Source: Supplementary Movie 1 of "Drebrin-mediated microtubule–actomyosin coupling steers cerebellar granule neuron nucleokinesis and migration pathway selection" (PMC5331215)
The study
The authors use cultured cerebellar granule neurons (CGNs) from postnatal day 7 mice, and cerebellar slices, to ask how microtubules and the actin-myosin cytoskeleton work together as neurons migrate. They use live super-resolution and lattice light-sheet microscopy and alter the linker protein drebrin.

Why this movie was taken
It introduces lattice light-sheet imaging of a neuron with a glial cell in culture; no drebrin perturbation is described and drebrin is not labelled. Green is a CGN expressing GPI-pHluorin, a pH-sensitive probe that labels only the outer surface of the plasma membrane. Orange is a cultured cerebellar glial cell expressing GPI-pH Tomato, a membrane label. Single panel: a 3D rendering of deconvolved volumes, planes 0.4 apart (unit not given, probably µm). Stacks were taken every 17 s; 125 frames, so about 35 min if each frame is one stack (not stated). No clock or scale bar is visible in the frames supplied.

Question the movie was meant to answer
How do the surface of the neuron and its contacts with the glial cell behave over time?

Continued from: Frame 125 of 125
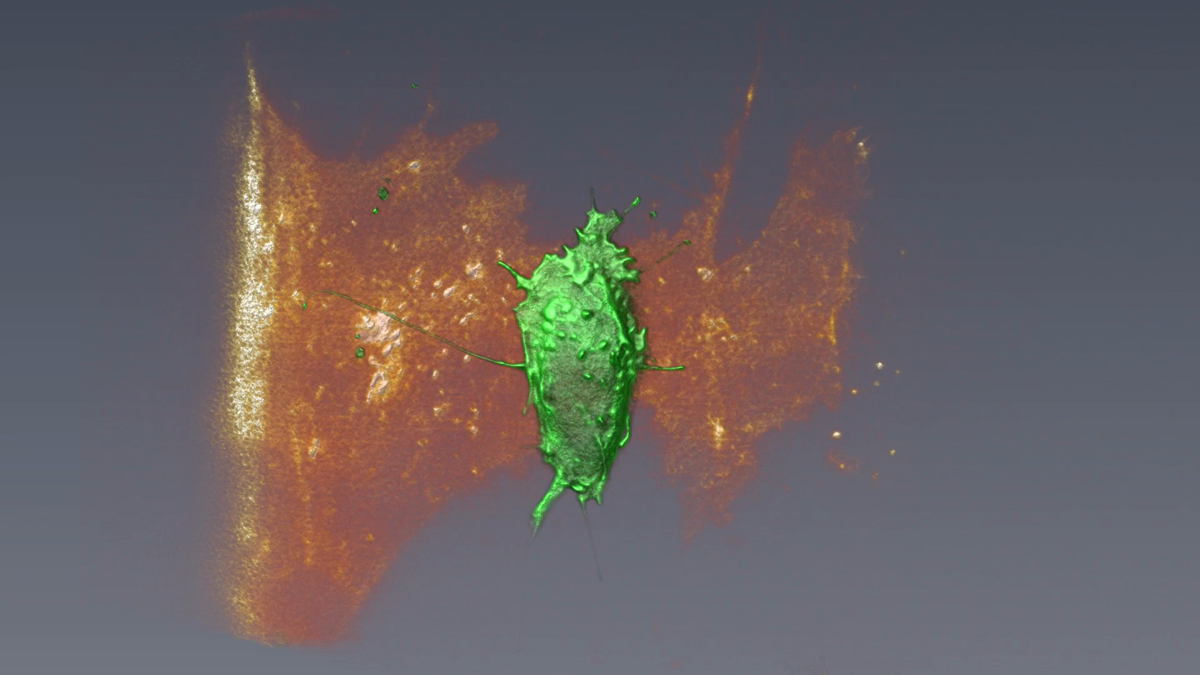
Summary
The granule neuron's soma lies as a shallow dome on one face of a flattened glial cell, while its surface is continually rebuilt. Short filopodia, knobs and ridges appear and vanish in abrupt rounds, probably through actin turnover and myosin tension, neither of which is labelled. Long ridges and flank filopodia are replaced from frames 4 to 25. Both ends and a hooked process are remodelled from about 40 to 87, and knobs, curved ridges and filopodia form and break up from 97 to 125. One fine process across the glia recurs throughout, although overlying membrane hides parts of it mid-movie. The first and last frames share nearly the same view and show no soma translocation. The glial outline also changes little, while its membrane-rich bodies regroup. Edge-on views near frames 30 and 91 show the layering; fading and narrowing elsewhere are mostly rotation. The image data change only every five or six frames, at the same 24 frames as in the companion single-slice movie. The movie therefore holds 25 stacks, or about 7 min if they are consecutive at 17 s.

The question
The movie answers this largely for a stationary neuron. Its free face and edges are dynamic while its seat on the glia is stable. In the companion slice, which has a fixed view, the neuron's glia-facing membrane stays straight and closely apposed through all 25 stacks. Protrusions there form on the free face and one edge, while the opposite edge shifts by no more than about 5% of the section's length. No gap is resolved and there is no engulfment. Finer contacts differ. The hooked process reaches or passes the same glial spot from frame 40 to 70, is interrupted at 71–75 with a piece left on the spot, and is continuous again beside it by 76. The longest process spans the glia in frames 1, 74 (faintly) and 125. Adhesion is unlabelled; in other work, adhesion molecules form plaques in the soma and small junctions in the leading process at neuron–glia contacts (PMC4289176). Without translocation, the movie cannot show how contacts change during migration.

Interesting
First, the long process outlasts most short filopodia although its root keeps changing, from a cone to a narrow base, to a branched web and finally to a smooth strand. It may be held under tension by adhesion. I am fairly sure of its persistence, unsure of the cause. Cutting it by laser and watching for recoil, with adhesion and actin labels, would test this.

Second, the glial cluster brightens. In the fixed companion slice its bright area grows about 2.5-fold over the first five stacks and then levels off, and it lies between the upper and lower glial membranes. Membrane is therefore probably collecting in near-neutral internal compartments, though deep infoldings are possible. I am fairly sure of the change in that slice, less sure of the cause. An endocytic tracer and brief surface acidification would separate the two.

Third, neuron-labelled particles, some ring-like, stay nearly fixed off the glial sheet. They may be shed membrane tethered by unlabelled material. I am fairly sure of their position but not their origin. Imaging from plating with a matrix or all-membrane dye would show whether the neuron sheds them and what holds them.

